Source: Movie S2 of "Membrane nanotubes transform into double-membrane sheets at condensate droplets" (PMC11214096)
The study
The authors use giant unilamellar lipid vesicles (no cells, no proteins) filled with a dextran/PEG polymer solution as a cell mimic. Osmotic deflation makes the interior separate into a PEG-rich and a dextran-rich phase and creates excess membrane, which is stored as nanotubes pointing into the vesicle. They ask how these membrane structures behave at the interface between the two liquids.

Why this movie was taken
To follow an internal nanotube in one deflated vesicle over time. It is a single-panel confocal time series, 256 x 256 pixels. The red-to-yellow signal is the membrane dye ATTO-647N-DOPE (brighter means more dye signal); the polymer phases are unlabelled and look dark. The large ring is the mother vesicle membrane. The standard lipid mix is DOPC:DPPC:cholesterol 64:15:21; the exact mix and deflation step for this vesicle are not stated. Scale bar 10 µm. No clock is printed and the real frame interval is not stated; playback is 100 frames per second.

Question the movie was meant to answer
Does the shape of the nanotube inside the vesicle change over time, and if so, where along it and how?

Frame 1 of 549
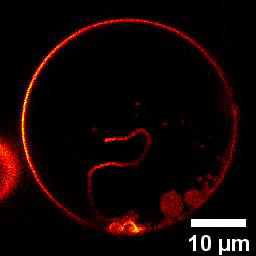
The system is a bare lipid bilayer enclosing a polymer solution, with no proteins or cytoskeleton, so any reshaping must come from membrane mechanics, osmotic conditions and the two liquids. Deflation removes water, which concentrates the polymers until PEG-rich and dextran-rich phases separate, and leaves the vesicle with more membrane than its reduced volume needs. The excess is stored as inward nanotubes, stabilised in related vesicles by spontaneous curvature, probably arising from unequal polymer–membrane interactions on the two leaflets. Such tubes can also adhere to the liquid–liquid interface, where wetting lowers the free energy. The test is whether a tube kept there holds its shape or remodels.

At the start, the mother vesicle is round, about 39 µm across, and holds one long tube, roughly 30 µm in view, running from near the membrane-rich cluster at its edge through two bends to an end in the interior. So much of it in one optical section suggests that it lies along a flat interface, though the unlabelled phases cannot confirm this. The tube looks thin and unbranched, with no obvious sheet or bulge. Its uneven brightness may reflect focus or dye orientation, so it is not yet evidence of varying width. The visible end may be a true tip or simply where the tube leaves focus. Two rounded membrane bodies beside the wall probably store further excess area.

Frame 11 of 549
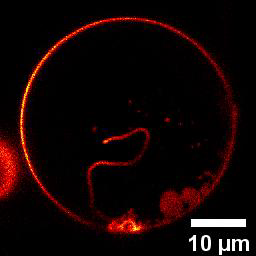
The nanotube is flexing but has not yet changed form. Small undulations come and go along the middle and free arms, as expected for a fluid bilayer tube of low bending rigidity driven by thermal motion, while the two large bends and the anchoring near the membrane cluster persist. The whole tube stays in the optical section despite this motion, which fits confinement to the liquid–liquid interface but does not prove it. The end also remains in place, so it is probably a true tip. It looks slightly brighter now, but that is within the frame-to-frame flicker and is not evidence of widening.

The two rounded bodies have moved from being separated to touching, with a dark gap left between them; whether they have fused cannot be resolved. Their dye signal is even, without a bright rim, so I would refine the earlier note: they may be flat double-membrane sheets viewed face-on, though grazing sections through vesicles could look similar.

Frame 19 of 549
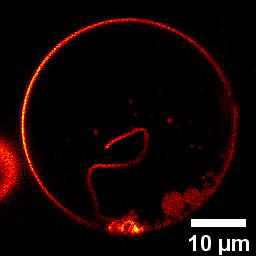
The nanotube keeps bending without remodelling. A short hook forms just behind its tip and relaxes within a few frames, leaving the free arm almost straight. The tip ends about 1 µm nearer the middle arm, although roughly a third of that is drift of the whole vesicle. The bend joining the free arm to the rest looks tighter in the latest frame, but one frame cannot show whether this lasts. The attached arm now slants toward the membrane cluster, so its bend is also shifting slightly. Such quick, reversible bending fits thermal motion of a soft bilayer tube, probably slowed by viscous drag from the polymer phases.

The tip's earlier brightness has faded and its width looks unchanged, supporting the reading of flicker rather than membrane collecting there. The two rounded bodies still touch but keep separate outlines and the gap between them, so there is no sign that they have fused.

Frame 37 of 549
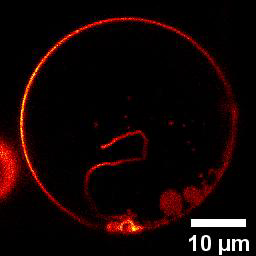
The nanotube is still a soft, mobile cylinder redistributing its bends, with no sign of membrane reorganising into another shape. A shallow wave forms in the middle arm and flattens again within about ten frames, while the sharp bend next to the attached arm opens into a broad curve. The tight bend behind the free arm, noted last time, rounds off almost at once, so it was a passing fluctuation; the new squared turn may be one too. Near its foot, the attached arm bows and now meets a faint strand running along the membrane cluster. Its base is probably sliding or tilting there, though the dim signal leaves this open. The free arm keeps its length and apparent width, so nothing suggests that membrane area is collecting at the tip.

The two rounded bodies have parted, with a clear gap between them. Their contact was therefore reversible, and they had not fused.

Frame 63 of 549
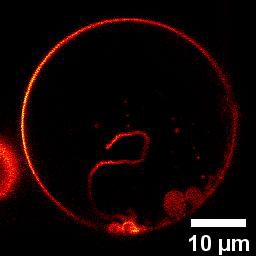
The nanotube goes on bending at nearly constant length and apparent width, so this is still thermal shape fluctuation rather than remodelling. The free arm passes through an arch, a shallow S with a flattened tip and a nearly straight form, then ends kinked about 3 µm behind its tip. The tip lies closer to the bend, but the kink and slight vesicle drift account for this: the arm's contour stays near 7–8 µm, with no clear sign that the tube is shortening. The squared turn from the last note rounds off within a few frames and only partly sharpens again, so it too was transient.

At its foot, the attached arm now curves smoothly into the faint strand along the membrane cluster, which strengthens the reading that this strand is the tube's base. The two rounded bodies touch again while keeping separate outlines and a dark gap beneath, probably jostling without fusing.

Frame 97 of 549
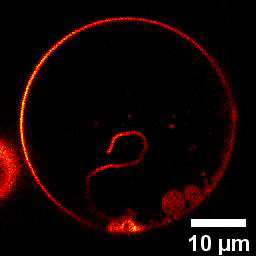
The nanotube still behaves as a flexible, fluid bilayer cylinder, changing where it bends without gaining or losing visible length. The squared turn opens into a smooth loop, while the middle arm first arches toward the tip, then sharpens into a kink that lasts several frames and is gone by the latest one. Such a reversible kink argues against a fixed defect or branch point; thermal bending, damped by the surrounding liquids, remains the likeliest cause.

The free arm hooks more steeply toward the middle arm, and the gap between them narrows from about 3 to 2 µm before reopening slightly. They do not touch, and the arm's contour stays near 7–8 µm, so bending explains the approach without retraction. The tip shows no lasting widening.

At its foot, the tube becomes fainter and harder to separate from the membrane cluster, probably because it tilts out of focus. The two rounded bodies stay in contact but unfused.

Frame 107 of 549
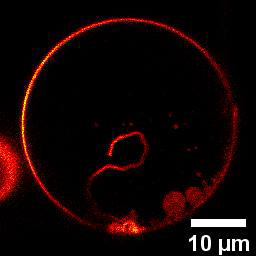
The nanotube continues to exchange bends along its length without becoming a different membrane structure. Its middle arm, nearly straight at first, rises into a crest beneath the tip with a shallow dip beside it, and this wave persists through the second half of the interval. Meanwhile, the free arm's kink near the tip stays but the loop behind it tightens into a corner only in the latest frame. The free arm still measures about 7–8 µm, so the nearly closed loop reflects bending, not retraction. The tip stays about 2 µm from the crest, giving no sign of adhesion or fusion between tube segments.

The tube keeps an even, thin profile to its tip, so no visible width change or sheet has appeared. At its foot, the faint strand reappears above the membrane cluster for a few frames, supporting the view that its earlier fading was tilt or focus. The two rounded bodies keep separate outlines.

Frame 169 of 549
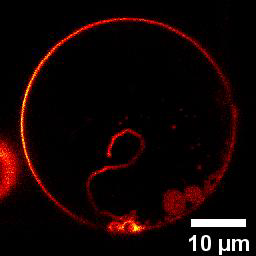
The nanotube is still flexing as a thin cylinder, and its bends relax and re-form while its membrane stays in that shape. The crest in the middle arm flattens early, leaving a gentle slope that wavers without rebuilding. Over the same period the free arm's kink straightens and its tip swings away, widening the gap to the middle arm from about 2 to nearly 3 µm. The tip then hooks back to about 2 µm, and a corner appears at the top of the loop in the latest frame. This return without contact or clear shortening again favours thermal bending over retraction or adhesion.

The free arm stays brighter than the far side of the loop even as both reorient. Small depth differences could explain this, and with no resolvable widening at the tip it is not yet evidence of remodelling.

The attached arm now shows up more continuously down to the membrane cluster, supporting the earlier view that its foot had tilted or left focus. The two rounded bodies remain in contact but distinct.

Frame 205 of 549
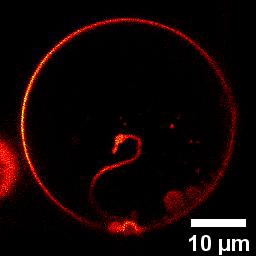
The nanotube has probably begun to remodel: where its hooked end bends into the top of the loop, about 3 µm behind the tip, it has broadened into a filled patch roughly 1.5–2 µm across, while the tube on both sides stays thin. The tip I had been watching is therefore not where it starts. The arm only flexes until just before the end, its tip hooking inward but staying about 2 µm from the middle arm. Then the loop contracts, shortening the visible tube by roughly 2.5 µm over frames 197–201, and at frame 201 the patch opens at the bend and keeps widening.

Its even dye signal without a dark lumen suggests a small double-membrane sheet, though a bulge or an unresolved tight fold remains possible until it persists. A sheet would lie flatter on the liquid–liquid interface and gain wetting energy, at the cost of the tube's preferred curvature. Tube membrane feeding the patch would shorten the loop, but most of the contraction comes before the patch is resolvable, so the tube may also have widened slightly or tilted.

The membrane cluster and the rounded bodies dim over the same frames, while the far side of the loop brightens, so focus probably shifted too; that would not shorten the tube in the image plane or create such a local widening.

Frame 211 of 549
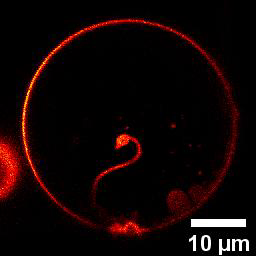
The nanotube is now converting into a sheet: the patch persists and grows from just under 2 to about 2.4 µm across, while the free tube beyond it shrinks from about 2 µm to a short pointed nub. Because these changes run together and the nub stays in focus, the patch is probably absorbing the distal tube's membrane, rather than the tip tilting away. The patch began behind the tip but has nearly become the tube's end.

Its persistence argues against a passing fold. Its filled interior also favours a flat double-membrane sheet, since a bulge this wide should begin to show a dark lumen. Larger contact with the liquid–liquid interface could pay for losing the tube's preferred curvature. The outline becomes more compact, as expected if the strongly bent rim costs energy and is kept short.

The tube on the loop side stays thin and continuous but also shortens by about 2 µm, so it is probably feeding the sheet as well. Bending can hide or mimic small length changes, so the interval alone does not prove this.

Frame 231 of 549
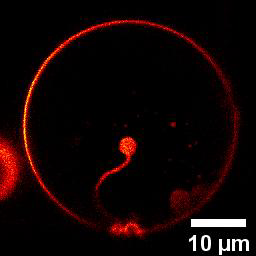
The sheet is now consuming the nanotube from its tip toward the membrane cluster. It takes in the remaining nub within about two frames, making itself the tube's end, and then draws in the loop, confirming that the loop side feeds it. About 6 µm of tube disappears as the patch widens from about 2.4 to just over 3 µm, more than bending alone readily explains, while the remaining tube stays thin and continuous with the sheet's edge.

The filled, nearly circular outline fits a double-membrane disc whose costly curved rim is minimised at that area. A rough area balance also fits: two flat membranes of this size need a tube about 0.4 µm wide, whereas a spherical bulge would need about 0.8 µm. The dye gives an independent estimate: signal per length of tube, compared with signal per area of a double membrane, implies a tube about 0.3–0.4 µm wide. Growth probably favours itself, since area gained on the liquid–liquid interface rises faster than rim length, but the unlabelled interface leaves that wetting drive inferred.

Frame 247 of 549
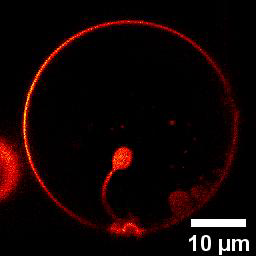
The sheet keeps consuming the nanotube, now steadily and at a single junction, and is drawn toward the membrane cluster as the tube between them shortens. The remaining tube falls from roughly 15.5 to 11 µm and loses its S-bend to become one shallow arc, while the sheet grows from just over 3 µm across to about 3.3 by 4.5 µm. The foot stays attached and becomes clearer, so tilt out of focus does not explain the loss. The area balance fits a tube about 0.5 µm wide feeding a double membrane, close to the earlier estimate, and the sheet's interior stays filled, without a dark lumen.

The sheet's outline changes from nearly round to a teardrop tapering into the tube, with a brief lopsided stage. Probably the tube flattens and opens at this neck faster than rim tension can round the sheet; pulling from the anchored tube or shape fluctuations could contribute. The unconsumed tube stays thin, so conversion is confined to the junction.

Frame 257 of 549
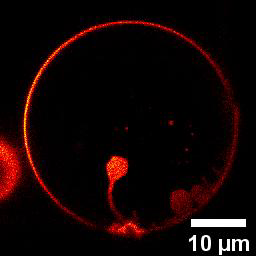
The sheet keeps absorbing the nanotube through its neck, and because the foot is anchored in the membrane cluster, each length converted draws the sheet toward the vesicle wall. The tube shortens from about 11 to 8 µm while the sheet's centre moves about 2 µm. The sheet gains only a few tenths of a micrometre in diameter, to roughly 3.8 by 4.8 µm, as expected: added membrane is spread over an already large double layer.

Loss per frame, about 0.3 µm, is no slower than before, consistent with continuous conversion limited by drag or membrane flow rather than sudden collapse. The shortening tube swings steeper near the neck but keeps its width, so no second sheet starts along it. The neck rounds off and tapers again, suggesting that rim tension competes with tube inflow and thermal fluctuation. The flat side of the sheet in the latest frame is a compression edge, not a facet. The two rounded bodies remain distinct.

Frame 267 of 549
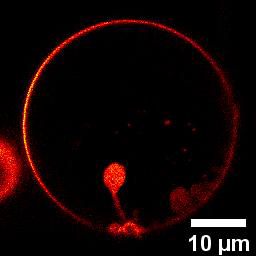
The sheet goes on converting the nanotube at its neck, reeling itself toward the membrane cluster at roughly the earlier pace. The tube drops from about 7.5 to 5.5 µm and the sheet's centre moves nearly 2 µm toward the wall, far more than the vesicle's slight drift. The sheet stays about 4 µm wide but lengthens to about 5 µm including its taper, a small gain that a thin tube feeding a double membrane would give. This near-steady loss despite a longer rim favours a local limit at the neck or drag, though which is unclear.

The remaining tube changes from an arc to an almost straight strand, and the sheet becomes a teardrop pointing along it. Tension between the dragged sheet and the anchored foot probably contributes, but a shorter tube also bends less under thermal motion. The tube stays thin down to its foot, so flattening remains confined to the neck. The two rounded bodies remain distinct.

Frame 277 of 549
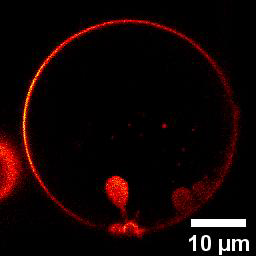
The sheet keeps taking up the nanotube through its neck and is now almost at the membrane cluster. The tube falls from about 5.5 to 2.5 µm while the sheet's centre moves about 2.5 µm toward the still-attached foot, a similar or slightly faster pace than before. There is no sign that the shrinking supply slows the conversion. A shorter tube offers less viscous drag, but the unclear neck position makes a true speed-up uncertain.

The sheet gains only a few tenths of a micrometre, to roughly 4.2 by 5.8 µm, as expected for spreading a thin tube over a double layer. Its taper becomes lopsided, with one flank straight and the other rounded; rim tension probably has not evened out membrane arriving at the neck. The last tube stays thin but fainter, perhaps tilting toward the wall.

A faint spur beside the foot stays separate from the tube, so the strand I earlier read as the tube's base may belong to the cluster instead.

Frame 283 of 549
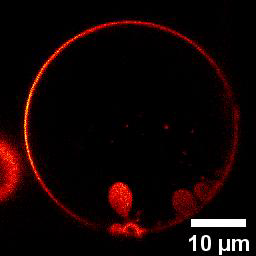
The sheet has now taken up nearly all of the nanotube, leaving a neck of about 1 µm where there was roughly 2.5 µm of tube, and it stays tethered to the membrane cluster. With the vesicle's small drift subtracted, its far edge moves about 1 µm toward the foot. The pace is similar to before or slightly slower, so there is no final snap onto the wall.

The sheet barely enlarges, as expected from so little added tube. Its lopsided taper shortens into a more even egg shape, about 4.4 µm wide, probably because rim tension can round the edge as the inflow of tube membrane runs out.

In the cluster, a smaller membrane arch nearly closes into a ring around a clearly dark lumen. A lumen is therefore resolvable here, which strengthens the reading of the filled structure as a double-membrane sheet. The smaller rounded body also shows a dim centre in the latest frame, so it may be a vesicle instead of a sheet.

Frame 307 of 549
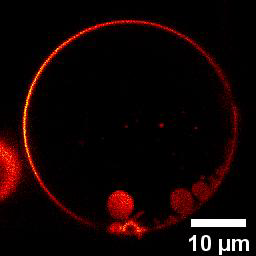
The sheet has finished consuming the nanotube and relaxed into a nearly circular double-membrane disc about 5 µm across, resting against the membrane cluster. The last neck disappears and the egg shape rounds up over the first half of the interval, while the far edge moves about 1.5 µm toward the foot; the disc then holds its shape and position. Its area barely changes, so this late step is mainly rim tension shortening the strongly curved edge once no tube is left to distort it. The stop fits an exhausted tube supply, though a connection too short to resolve probably still joins disc and cluster.

The totals agree: the disc carries roughly as much dye as the whole tube did before conversion, so the tube can account for it without a large extra supply through the foot. Two flat membranes of this size correspond to the original 33 µm of tube at a width just under 0.4 µm, whereas a sphere would need about 0.7 µm. Liquid-disordered membranes in this polymer system are reported to prefer cylinders nearer 0.12 µm wide [PMC6465328], so this tube is either unusually wide or its size is overstated by blur. The even interior still lacks a bright rim or lumen.

The spur beside the foot outlasts the tube, confirming that it is separate. The smaller rounded body looks filled again, so its earlier dim centre is weak evidence for a vesicle.

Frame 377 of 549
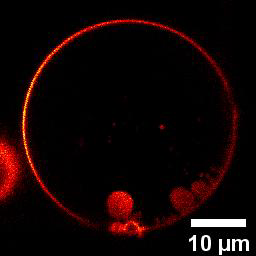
The disc-shaped sheet has reached a stable state: once the nanotube is used up, it neither grows, reverts to a tube nor changes further. Over 70 frames, not far short of the time the whole conversion took, it stays nearly circular, about 5 µm across, and next to the membrane cluster, moving only with the vesicle's slight drift. A circular edge is expected at fixed area, because it makes the curved rim as short as possible.

A free double-membrane sheet this large could lower its rim energy further by curling into a cup and closing. The disc shows no bright rim, lumen or shrinking outline, so something holds it flat. Adhesion to the liquid–liquid interface is the likeliest candidate, although that interface remains unseen. A membrane that prefers to be curved also makes a curved rim cheaper, and in theory this raises the size at which a sheet closes [PMC3299685], so the spontaneous curvature that stored the tube could help.

The spur beside the foot shortens to a blurred stub, which could be tilt or real shortening. The two rounded bodies keep jostling without clearly fusing, and the smaller one's outline varies too much with focus to interpret.

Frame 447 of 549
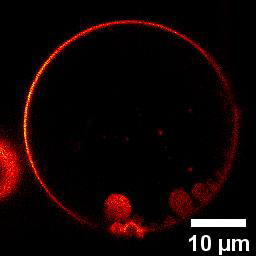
The disc-shaped sheet persists: it keeps its nearly circular outline, about 5 µm across, and evenly filled interior, with no tube growing back and no curling into a cup. The sheet is therefore favoured, or at least trapped, under the present conditions. It need not be irreversible, because in another vesicle of the same study sheets turn back into nanotubes. The disc does shift by roughly 0.6 µm along the membrane cluster relative to the vesicle wall. It is therefore not rigidly fixed, as expected for a sheet that can slide within a fluid interface while probably staying tethered.

Several small dye-bearing specks, probably lipid aggregates or tiny vesicles, wander through the interior, some remaining in focus throughout. Particles free in bulk liquid should leave the section more readily, so they may be held at the same interface as the disc, though slow diffusion in the viscous polymer solution could also explain this.

The two rounded bodies end separated by a narrow gap, so they remain unfused. The smaller one now has a clearer outline, probably through a focus change.

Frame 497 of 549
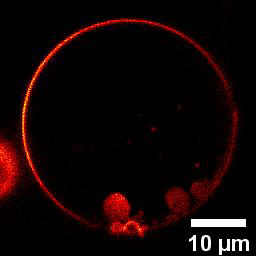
The disc-shaped sheet stays in its end state: it remains nearly circular, about 5 µm across and evenly filled, and once the vesicle's slight drift is subtracted it hardly moves along the membrane cluster. The lack of further sliding suggests that its earlier shift was a local wander rather than steady transport, with the disc probably still tethered or resting in the curved corner where the interface meets the cluster.

Three of the dye-bearing specks can be followed throughout. They move about 1–2 µm in different directions, so they are probably diffusing rather than carried by a common flow, and all stay in the optical section. This modestly strengthens the idea that they sit at the same flat interface as the disc, although slow diffusion in viscous polymer could still keep them in focus.

The spur in the cluster shows up again as a distinct strand, so its earlier shortening was probably tilt or focus. The two rounded bodies touch briefly and separate again, still unfused.

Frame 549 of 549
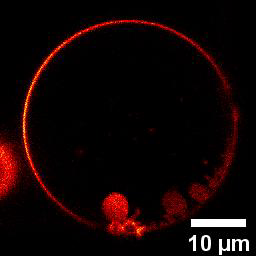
The disc-shaped sheet persists to the end of the movie as the final state of the former nanotube: it stays nearly circular, just under 5 µm across and evenly filled, and no tube re-emerges. It shifts only a few tenths of a micrometre relative to the vesicle wall, so it is probably still tethered at the cluster.

The surroundings change more. The cluster's arch draws into a smaller ring around a dark lumen, the spur lengthens, and irregular membrane appears along the wall beside the smaller rounded body. Because the larger rounded body and several specks dim meanwhile, a small focus shift probably explains much of this. The two rounded bodies end apart and unfused.

The movie's answer is therefore yes: the tube flattens first a few micrometres behind its tip, takes in the tip, then converts progressively toward its foot. Adhesion to the liquid–liquid interface remains the likeliest drive, but the unlabelled phases leave it inferred.

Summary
This protein-free vesicle stores the excess membrane from deflation as an internal nanotube, and during the movie that tube turns into a flat sheet. Real time is unknown, so times are frame numbers. From frame 1 to about 196, the tube, just over 30 µm long, only flexes, probably thermally, with no lasting shape change. Over frames 197–201 the loop contracts by roughly 2.5 µm, and at frame 201 a filled patch opens at a bend about 3 µm behind the tip. It absorbs the tip by about frame 213, then consumes the tube toward its foot in the membrane cluster at about 0.3 µm per frame, reaching just over 3 µm across by frame 231 and leaving only a short neck at frame 283. The neck disappears before frame 290, and by frame 307 the sheet has rounded into a disc about 5 µm across, which persists to frame 549. Wetting of the liquid–liquid interface probably pays for losing the tube's preferred curvature, while rim energy favours a circular outline. Since the phases are unlabelled, that drive is inferred.

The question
Yes, the shape changes. The tube begins to widen at a bend just behind its tip, not at its foot, takes in the tip, and then converts along its whole length at a single moving junction. The unconverted part stays thin and anchored. Frames 1–196 show the flexing tube, 197–213 the onset, 213–283 the progressive conversion, and 307–549 the stable disc. This fits the reported tendency of such conversions to start from the interior ends of tubes [PMC9965763]. The movie clearly answers whether and where the shape changes. How is answered partly: a filled interior without a lumen or rim, an area balance and a dye comparison favour a double-membrane sheet over a spherical bulge, and the final disc carries roughly the dye of the original tube. One optical section cannot prove flatness, and it does not show the interface or what triggered the onset.

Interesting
1. Conversion starts after a long quiet period, at one bend behind the tip. This suggests a nucleation barrier, perhaps crossed where bending or interface contact is strongest. Another vesicle of the same study starts at a tube branch, so more than one kind of site can work. Confidence is low from one event here, and focus shifted at the same moment. Many tubes could be filmed faster at super-resolution, scoring waiting time and starting position.

2. The tube shortens at a near-steady pace despite a growing rim and shrinking supply, so a step at the neck or viscous drag may limit conversion. Confidence is moderate for the steady pace, low for the cause. Varying polymer viscosity and membrane composition, with a calibrated clock, would separate these. In another vesicle of the same study sheets turn back into tubes, so the disc's persistence here does not show that conversion is irreversible.

3. The two rounded bodies near the wall resemble the final disc but are dimmer, and they touch repeatedly without clear fusion. The disc itself dims by about a quarter as it nears the wall, so focus or tilt could explain much of their dimness, and they may be earlier converted tubes; confidence is low. Z-stacks with labelled phases would show whether they are flat, double and at the interface; photobleaching would test their connection to the mother membrane.

